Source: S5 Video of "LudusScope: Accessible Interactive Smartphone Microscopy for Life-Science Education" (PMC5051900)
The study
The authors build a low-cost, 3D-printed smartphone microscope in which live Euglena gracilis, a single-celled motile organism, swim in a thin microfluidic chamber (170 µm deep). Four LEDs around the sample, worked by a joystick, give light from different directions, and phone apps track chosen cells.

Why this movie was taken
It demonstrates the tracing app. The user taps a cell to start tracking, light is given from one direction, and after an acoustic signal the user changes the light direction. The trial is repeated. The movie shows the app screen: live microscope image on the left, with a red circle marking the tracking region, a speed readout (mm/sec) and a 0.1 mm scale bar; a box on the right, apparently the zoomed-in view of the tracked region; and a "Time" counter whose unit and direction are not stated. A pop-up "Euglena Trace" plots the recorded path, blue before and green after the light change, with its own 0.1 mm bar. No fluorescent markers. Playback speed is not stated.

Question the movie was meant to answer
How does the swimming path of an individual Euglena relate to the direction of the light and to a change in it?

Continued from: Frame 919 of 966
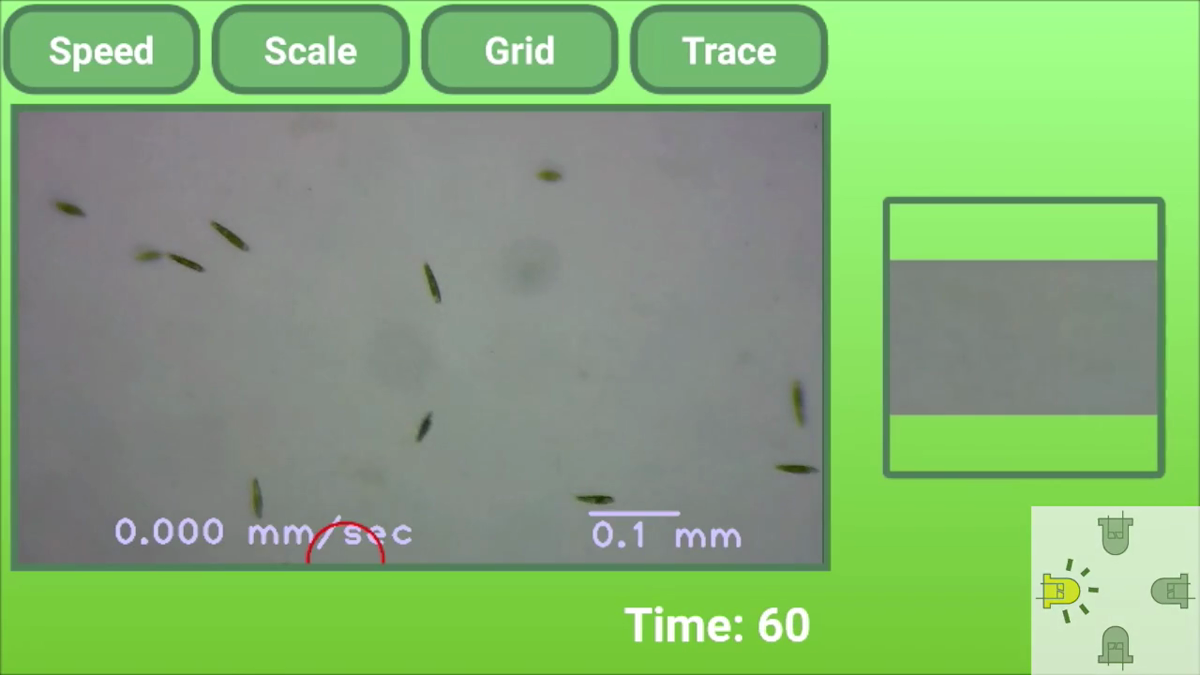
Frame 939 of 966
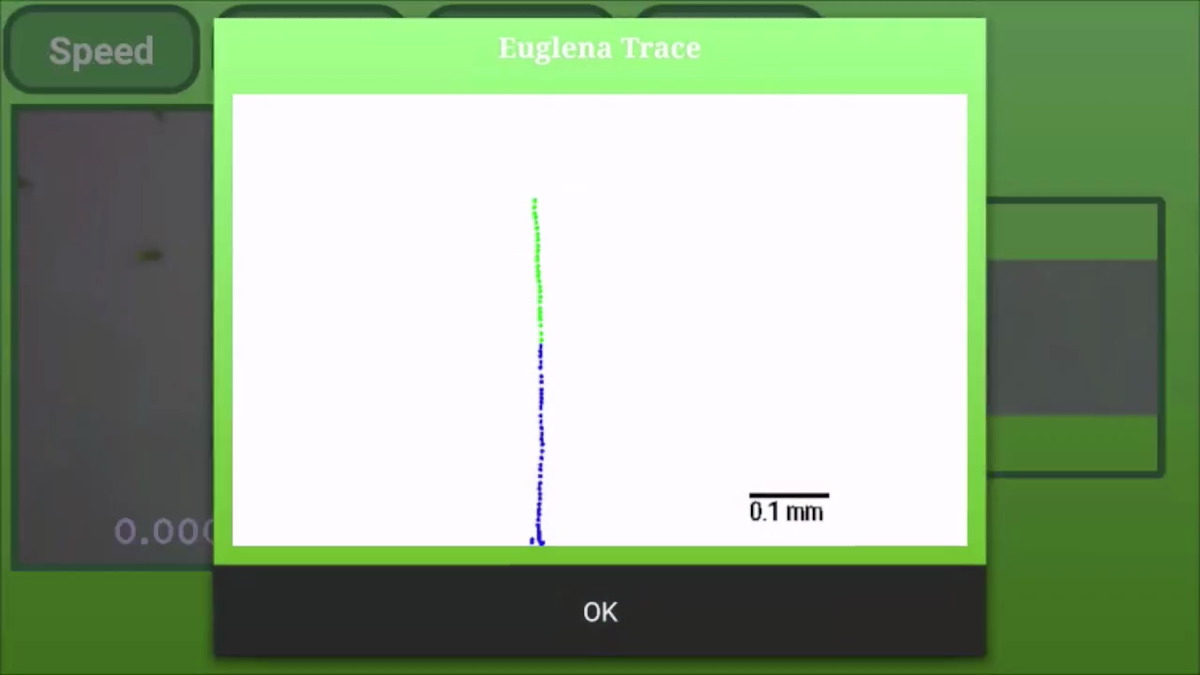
The trace confirms that the tracked *Euglena* never turned from the left-hand lamp. Its path is almost straight down for about 0.16 mm before the marked change and about 0.22 mm after it, roughly 2.5–3 s of swimming. The earlier cells turned about 0.08 mm after their marks, so this cell had ample distance to respond. A rightward drift of about 8 µm lies before the mark and stops there, so the path carries no hint of weak steering. Its even point spacing lacks the bunched pivot of trial two, so flagellar propulsion probably stayed regular. The small hook at the bottom comes from clipping and the follower.

Before the plot opens, the whole field brightens abruptly. Each earlier lamp change also shifted the brightness, so the left lamp may have gone off or been switched, and later headings no longer have a known stimulus. Two neighbours advance down-right and another leaves rightward, while the dark swimmer still goes toward the lamp side. The stalled cell keeps rotating in place. Thus the light can steer cells here, but individual photoresponse differs; the trace cannot tell failed detection from failed steering.

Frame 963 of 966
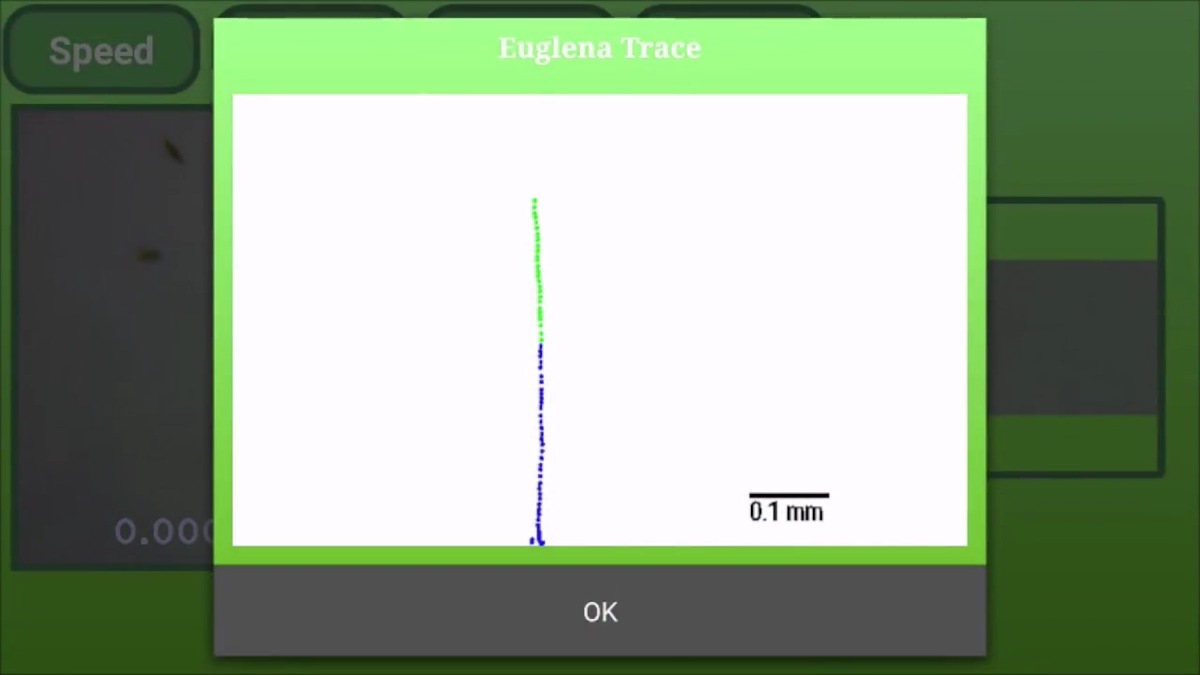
The remaining visible *Euglena* still behave differently from one another, while the tracked cell's trace is unchanged and adds nothing about its missing response. One spindle-shaped cell enters from the top and descends roughly one body length. Its axis tilts down-right, returns to nearly vertical, then tilts down-right again by about 35°. If the left-hand lamp is still on, this could be the start of steering away from it. However, the rocking also fits rolling along a helical path, and its rightward progress is small. The lamp state is unknown: the lamp diagram was gone before the plot opened, when the field brightened, and the present dimming affects the screen as a whole, so it says nothing about the lamp.

The short cell below stays in place, probably resting or stuck. A cell at the left edge drops out of view, probably the dark swimmer leaving toward the lamp side.

Across three trials, two tracked cells turned away from a new light and one did not, which supports negative phototaxis with real differences between individuals.

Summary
*Euglena* swims by beating a flagellum while rolling about its long axis. In the usual model, rolling makes side light flicker at a photoreceptor beside the flagellum, and bright light switches the beat from forward swimming to turning until the cell points along the light [PMC11588070]. This machinery is not visible here.

- Trial 1 (frames 1–319, from count 17): the tracked cell swam left, away from the right lamp. When the top lamp came on, it tilted briefly toward it, went end-on and came out heading down (by frame 123), and was nearly aligned by about count 24 (frame 245).
- Trial 2 (frames 333–665, counts from 148): a second cell, swimming at much the same 0.1 mm/sec, went down from the top lamp. After the field changed near frame 395 it swung briefly toward the right lamp, went end-on and came out down-left (by frame 491), but aligned only partly.
- Trial 3 (frames 665–966; count 55 at frame 787): most travelling cells descended under the top lamp. The tracked cell kept straight down under the left lamp, while some neighbours turned right (frames 843–919).

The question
The movie answers this partly. Both responding cells swam away from the first lamp, continued about 0.08 mm after the marked change, then turned away from the new one (frames 123, 255, 491, 601). In the image plane they turned in opposite senses, which makes a fixed turning bias unlikely, although both tipped through the chamber's depth. The third cell went straight for about 0.22 mm after the change (frames 843, 939), so light does not dictate every path. Several neighbours also ignored side light, and some swam toward it. With three chosen cells, spontaneous turns under constant light and no unswitched control, the movie supports negative phototaxis but cannot give its frequency or strength.

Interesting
1. Delay and wrong-way swing. Both turns came about 1 s after the trace's mark, or about 0.6 s after the field changed brightness, and both began with a small swing toward the new lamp (frames 85–97, 403–421). Held cells change beat within about 0.23 s of bright light and roll about once per second [PMC11588070], so the cell may have to roll into the right phase before it can turn away. Confidence is low, with two cells and an uncertain switch time. Test: record roll phase and flagellar beat at high speed with an electronically timed lamp.

2. Persistent descent. Many cells kept descending under side lamps (frames 565, 787), and the second tracked cell aligned only partly. This could reflect weak photoresponse, or a downward bias from stray light or a tilted stage acting through gravitaxis. The pattern is clear; the cause is a guess. Test: start with the bottom lamp, rotate the lamp sequence and level the stage.

3. Individual differences. One trial 3 swimmer kept going toward the left lamp while others fled it (frames 847–919), and a few cells in each trial spun on the spot. In other work, strong blue light makes some cells rotate on the spot while others swim straight on, and nutrient status is thought to shift that threshold [PMC5325543]; adaptation or undirected swimming could also explain the mix. I am confident of the mixed headings, not of the cause. Test: retest the same cells at several intensities after controlled feeding and dark adaptation.

